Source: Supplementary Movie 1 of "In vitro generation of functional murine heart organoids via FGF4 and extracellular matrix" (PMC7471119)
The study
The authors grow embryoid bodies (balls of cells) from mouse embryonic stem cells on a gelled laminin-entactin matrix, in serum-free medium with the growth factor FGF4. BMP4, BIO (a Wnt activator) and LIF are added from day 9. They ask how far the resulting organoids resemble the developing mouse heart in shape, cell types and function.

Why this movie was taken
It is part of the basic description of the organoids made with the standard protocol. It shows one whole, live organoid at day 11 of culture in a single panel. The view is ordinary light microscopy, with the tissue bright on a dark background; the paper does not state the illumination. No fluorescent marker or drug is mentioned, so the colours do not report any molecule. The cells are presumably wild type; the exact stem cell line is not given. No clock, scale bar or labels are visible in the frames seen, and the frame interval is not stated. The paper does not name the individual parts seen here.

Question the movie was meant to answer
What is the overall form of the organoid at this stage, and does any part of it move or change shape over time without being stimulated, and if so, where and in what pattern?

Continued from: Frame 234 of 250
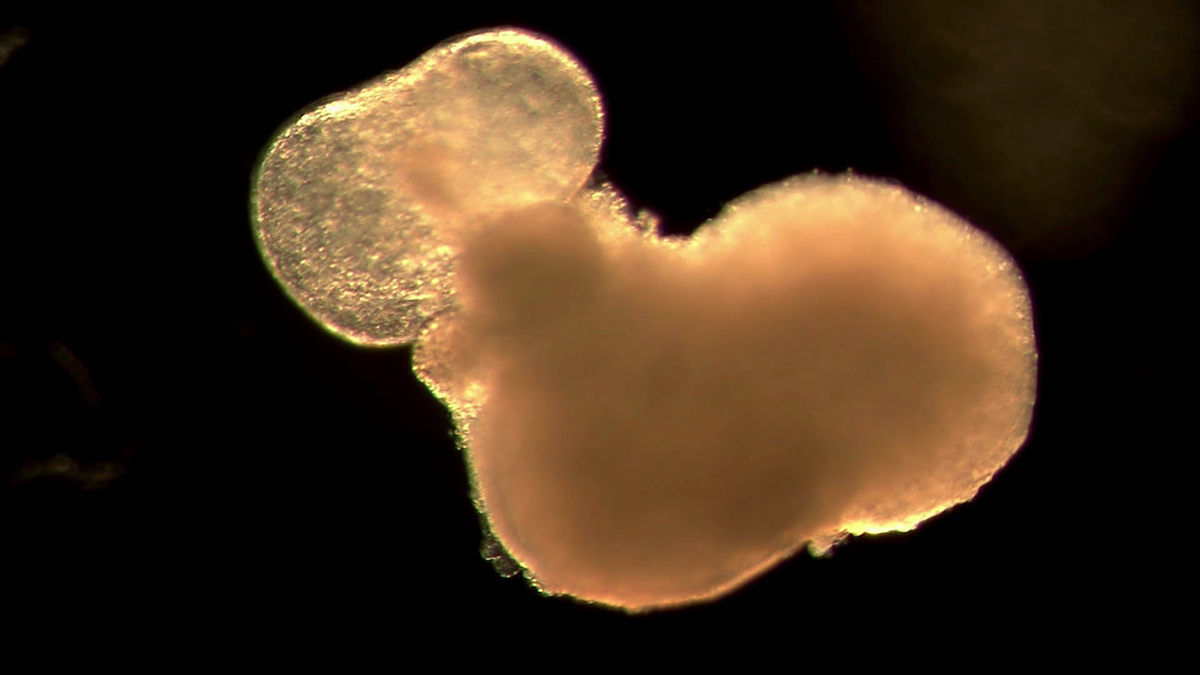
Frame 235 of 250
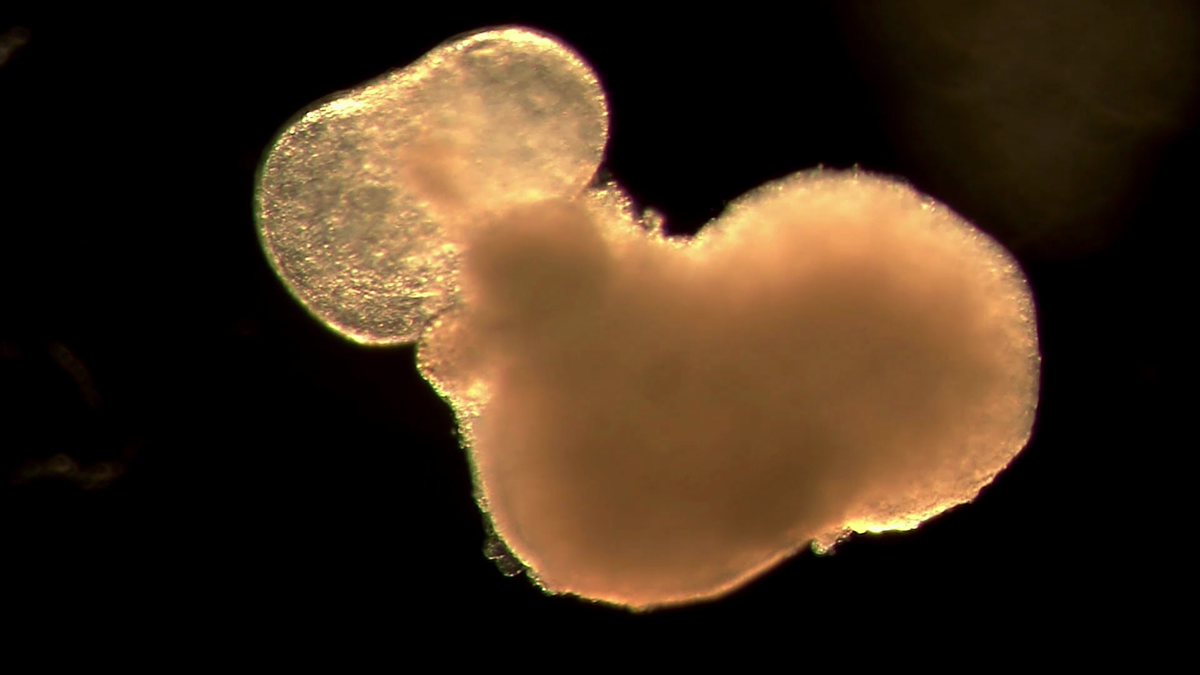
The organoid now makes the main stroke of the beat that began at frame 234, probably as rising calcium brings more sarcomeres into shortening. The sac, its basal knob and the cleft with its loose cells shift together away from the sac side, and the far dense lobe's outer edge goes with them, in one step large enough that a frame may be missing. The dense body's lower margin moves less, again suggesting a pivot or bend rather than a pure slide.

The crest of the far lobe's upper rim rises fully as it moves sideways, whereas the lobe's outer shoulder is still sunken and the cleft barely rises, so this lobe is locally changing shape or tilting. Recovery from the dip is thus complete at the crest but not at the shoulder. The lead over the sac fits muscle in or beneath the lobe, without excluding a deeper source. The sac keeps its outline, consistent with passive carriage. This single stroke confirms the onset at 234 but adds no new interval.

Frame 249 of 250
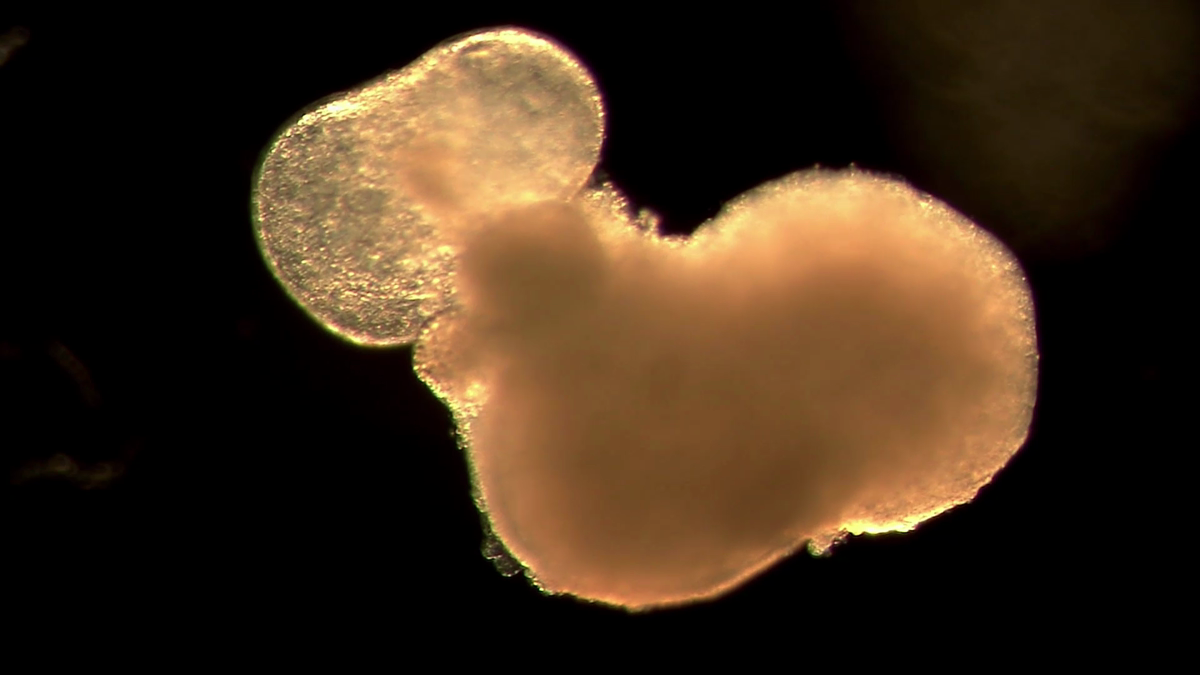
The organoid finishes the beat begun at frame 234, rests only briefly, then fires again. At 237 the far dense lobe's rim is raised while the tissue remains about half displaced. By 240–242 the sac, knob and lobe have eased back toward the sac side, probably as cardiomyocytes clear calcium. At 244 the lobe's rim has sunk again, but the sac and cleft have already covered almost half of their stroke, perhaps because a frame is missing just before, so this beat does not show the lead cleanly. The whole organoid is displaced at 246, and by 249 it has come most of the way back.

These onsets are about 10–11 frames apart, against roughly 15 early on and 12 at 222–234. This supports a lasting but uneven quickening, with rest giving up most of the time. Pacemaker-like cells may be reaching threshold sooner.

The recurring dip still favours muscle in or beneath this lobe, without excluding a deeper source. The sac's unchanged outline suggests passive carriage, and the overall form persists. At rest, however, the sac has crept by more than half a stroke since the first pause while the far lobe has moved much less, so the organoid has turned slowly on its support.

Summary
The organoid beats spontaneously, presumably because pacemaker-like cardiomyocytes fire and excite coupled neighbours, whose calcium release then shortens the sarcomeres. Neither firing nor calcium is visible here. Each beat starts with a local dip of the far dense lobe's rim, first at its crest and then at its outer shoulder. About one frame later the sac, its basal knob and the cleft swing away from the sac side in a fast stroke, followed by slower relaxation and rest.

There are 19 strokes, and the movie opens during the first, so the opening movement was relaxation. In 17 of the 18 beats whose start is in view, the dip leads the sac by about 0.7–1.4 frames; a repeated frame spoils the timing of the other (79–81). Dips are about 14–16 frames apart up to 168 (mean 15) and 10–12 afterwards (mean 11), a fairly abrupt change in pacing. Stroke size and width stay the same. Overall form persists and the sac appears passively carried, but at rest the sac creeps by more than half a stroke over the movie, so the organoid turns slowly on its support.

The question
The movie answers this partly. The form is clear in frame 1: an opaque, lobed body joined through a dense knob to a translucent, two-lobed sac. Unstimulated movement is also clear. Frames 105–113, 121–134 and 187–196 show rest, dip, stroke and relaxation.

The place is only partly resolved. During the dip the lobe's crest and shoulder draw closer by about 2%, which favours muscle in or beneath this lobe over a simple slide. The smaller movement at the dense body's lower margin suggests a pivot. Opaque tissue hides the source, and the sac turns by about a third of a degree with strain of 0.3% or less. The rate in beats per minute and cardiac identity cannot be read without a frame interval or marker.

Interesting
The rhythm quickens after about frame 168 and stays faster through the last beat at 246. Pacemaker cells may have warmed (warming speeds human stem-cell-derived cardiomyocytes, PMC10098744), or another pacemaker site may have taken over, although the dip still begins in the same lobe. I am fairly confident of the change in frames. A few frames are repeated or missing throughout, but unchanged stroke width argues against altered playback speed, and several frames would have to vanish from every late rest to mimic it. Timestamped, temperature-controlled calcium imaging would test this.

The far lobe's rim dips before the sac moves. Excitation could start there and spread, or the pull could take time to reach the sac. In another day 11 organoid of this study, voltage mapping shows activity at one end about 0.3 s before the opposite end, so sequential activation is plausible here, but this movie cannot show it. Fast voltage imaging with motion tracking, then blebbistatin to stop movement while keeping excitation, would separate these.

The sac keeps its outline while being carried. It may be a fluid-filled, non-muscle epithelium, as in the cystic embryoid bodies that express embryonic endoderm markers (PMC4454777), though a thin chamber wall with weak or out-of-plane contraction could be missed. I am moderately confident that it is passive. Staining for cardiac troponin T and epithelial markers, or cutting the sac free and watching for beating, would test this.

